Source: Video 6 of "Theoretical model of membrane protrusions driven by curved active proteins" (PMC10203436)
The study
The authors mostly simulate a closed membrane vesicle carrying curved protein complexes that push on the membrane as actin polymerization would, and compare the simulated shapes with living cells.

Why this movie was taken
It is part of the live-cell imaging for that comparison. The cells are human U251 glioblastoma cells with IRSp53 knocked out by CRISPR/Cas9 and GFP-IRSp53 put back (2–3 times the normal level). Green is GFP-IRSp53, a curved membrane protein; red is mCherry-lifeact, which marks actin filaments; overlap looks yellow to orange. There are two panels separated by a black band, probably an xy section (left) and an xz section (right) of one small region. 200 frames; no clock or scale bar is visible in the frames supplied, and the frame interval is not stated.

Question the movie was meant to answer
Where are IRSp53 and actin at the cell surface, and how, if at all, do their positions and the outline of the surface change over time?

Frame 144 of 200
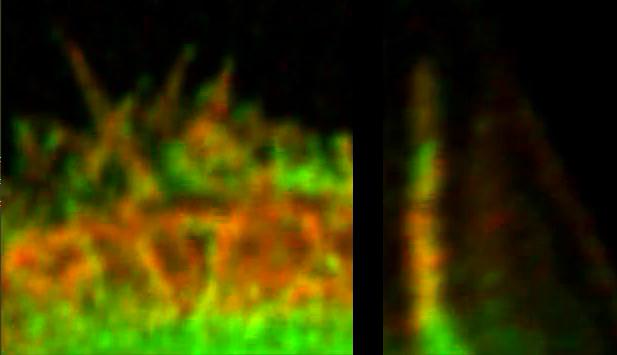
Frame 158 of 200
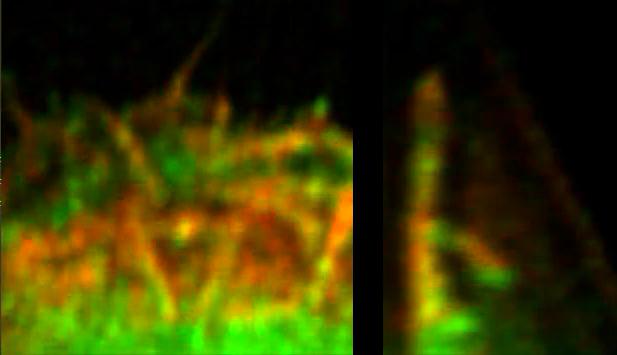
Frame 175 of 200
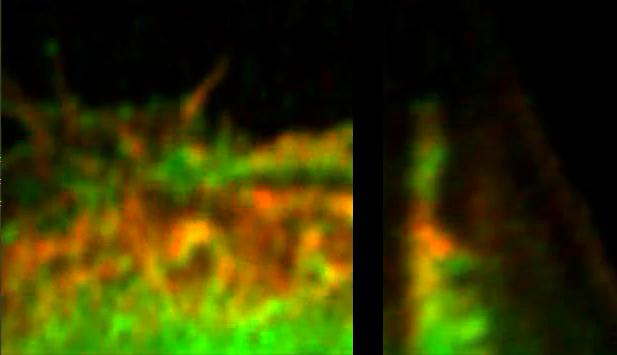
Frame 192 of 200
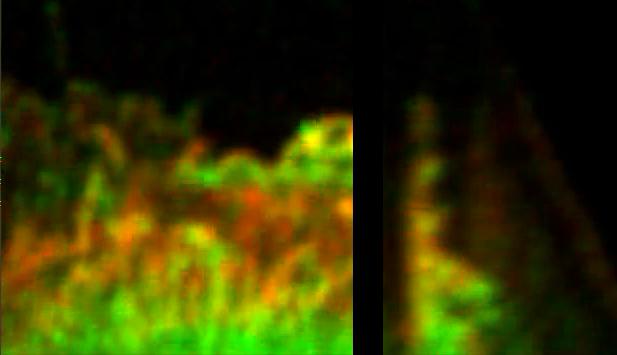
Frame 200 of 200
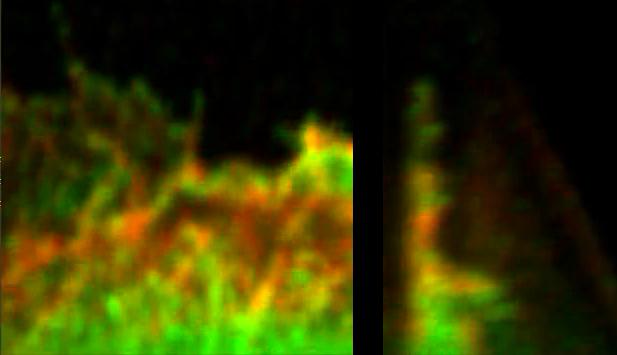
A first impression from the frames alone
Ring-shaped outlines and a backward-arching, IRSp53-capped projection could be a macropinocytic cup. Seen: the third upper projection arches back over the cell with IRSp53 at its tip and along its cell-facing side. It overhangs a dark pocket while the IRSp53-rich dorsal surface behind it rises (154-165), then is lost quickly (by 171). At about the same time, loops of overlapping IRSp53 and lifeact with dark centres appear within the actin band in the xy view (160-182), and a ring with a dark centre is visible on the far side late on (about 182-188). Established: dorsal ruffles can close into macropinosomes, and glioblastoma cells can macropinocytose. Inference: the projection may be the wall of a cup and the loops its rim. The notes call the xy structure only a hooked strand. Closure and uptake are not seen.

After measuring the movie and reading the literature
Apparent uptake cup is probably a bent protrusion
In one cell, a protrusion tipped with IRSp53 bends back over the surface and loop-shaped outlines appear below it, but one loop was mostly there beforehand, the other lies outside the side view, and no closing cup or fluid uptake is seen.

Cells swallow fluid when thin walls of membrane rise, curl over and close. The first reader suggested that a backward-arching projection at the edge of this glioblastoma cell, with ring-like outlines at about the same time, might be such a cup. The tests that would settle this, the full volume and a fluid dye, cannot be run on these files. All counts below come from one cell.

The projection is real. It appears at frame 149, and between 158 and 168 its tip swings about 1 µm cellward and rises about 1 µm while its root stays put. IRSp53 is concentrated at the tip and displaced towards the cell-facing side, even when the structure is nearly still. Its outer part vanishes by about 171, but its base persists as a ridge to the end. All 3 projections in this view move cellward for part of their life, the behaviour the authors label "moving to the center" here. However, only this one leans back beyond its root, with an IRSp53 offset about four times larger.

The rings do not support a cup. Correlating the panels shows that the side view covers only xy columns of about 134-180, and the xy view only the lowest layer, as drawn in Fig. 9E. So the overhang is above the xy layer, and the far ring is about 2.5 µm from the side section. That ring opens in a forked strand, stays put and breaks up; its score is within controls.

The central loop partly overlaps the side slab. A closed triangular outline with a dark centre is already there at 126-142, made of two straight strands and the border of the actin band, and it scores above controls at 143, before the projection exists. The centre is not a new hole. New is a bright hook that may, or may not, be the projection's low part; signal just above the sheet matches the loop's left limb best.

Against my reading, the loop beats all controls in 10 of 20 sampled frames, is roundest at 164-167, and its fitted radius narrows from 44 to 28 px while the projection arches. A narrowing rim would do this; so would shifting strands.

Neither of 2 loops becomes an inward-moving vesicle. Work with volumes warns that single slices misrepresent closure, and tent-pole ruffles have sheets between the poles, not shown here. The paper discusses macropinocytosis only for simulations.

I conclude: a bending, IRSp53-tipped dorsal protrusion over crossing actin strands, about 75%; a cup about 8%. What bends it is untested.

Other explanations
Macropinocytic cup or closing dorsal ruffle (about 8%). For: overhang, pocket, IRSp53 on the concave side, loop rounder and narrower at the same time and same y range. Against: the loop pre-dates the projection, no continuous wall shown, far ring outside the side section, 0 of 2 loops become an inward-moving vesicle, no cargo marker.
Part of a broader ruffle folding back without uptake (about 12%). For: veils at the margin; large one-sided IRSp53 offset. Untested: the side section is only about 1 µm wide; Movie 5 is tilted and zoomed at these times and shows no clear cup.
Imaging artefact for the projection or its IRSp53 side (about 5%). Channel delay: offset persists at near-zero velocity and does not correlate with velocity overall (rho 0.14, p 0.16), but in projection 2 it is larger while moving cellward (5 px) than when still (2 px), so a small delay effect is not excluded. Misregistration: xy shift up to about 3 px here, and at the 8 px search limit in Movies 7 and 8. Splice: none.
Small endocytic vacuole at the far ring alone: not excluded, but it stays put, deforms and disperses within about 15-20 frames.

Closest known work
Nearest: PMC10203436 (opened): same movie; centre-moving, IRSp53-tipped protrusions reported. Left as new: only the backward arch of one projection with IRSp53 on its cell-facing side, and the loops; n = 1 cell.
PMC8355319 (opened, passages): lattice light-sheet of macropinosome formation in macrophages; most (about 88%) form by ruffles colliding; warns that orthogonal slices can make a macropinosome appear closed or open wrongly. Differs: membrane and PI3K probes, closure followed in volumes.
PMC8375126 (opened, passages): tent-pole ruffles, filopodia embedded in ruffles that twist to close; reports them also on cancer cells. Differs: sheets between poles, not shown here.
PMC6385187 (opened, passages): full-length IRSp53 at the lateral edges of filopodia with a 150-200 nm gap to F-actin. Differs: both sides, super-resolution, so it does not explain a one-sided offset.
PMC8960877 (search abstract only): filopodia rotate, bend and buckle in 3D.
PMC5943408 (search abstract only): IRSp53 needed for CLIC/GEEC endocytosis.

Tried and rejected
Ring detector over all frames and sizes: not specific (876 hits above 0.3, many at the margin in frames 1-60). The fitted rim score helps only for the central loop. First argmax green-red offset was spoiled by the bright dorsal surface (30-40 px) and replaced by a local ridge measure limited to ±18 px, which could still be pulled by background green. Automatic tip tracking outside 158-168 jumps to the dorsal surface and was not used; inside that range it takes the farthest pixel above threshold. Block-wise slab matching for frames 150-175 was degenerate, so the slab position rests on the whole-movie correlation and Fig. 9E. In the event window the hook and the region right of the slab (x 180-240) correlate weakly with the signal above the sheet (green 0.21), so the hook is not shown to be the projection's base. Movie 5 as a 3D view of the event was not usable. Frame interval of about 1 s is inferred from Movie 5's last time stamp (196 s) and not used for the conclusions.

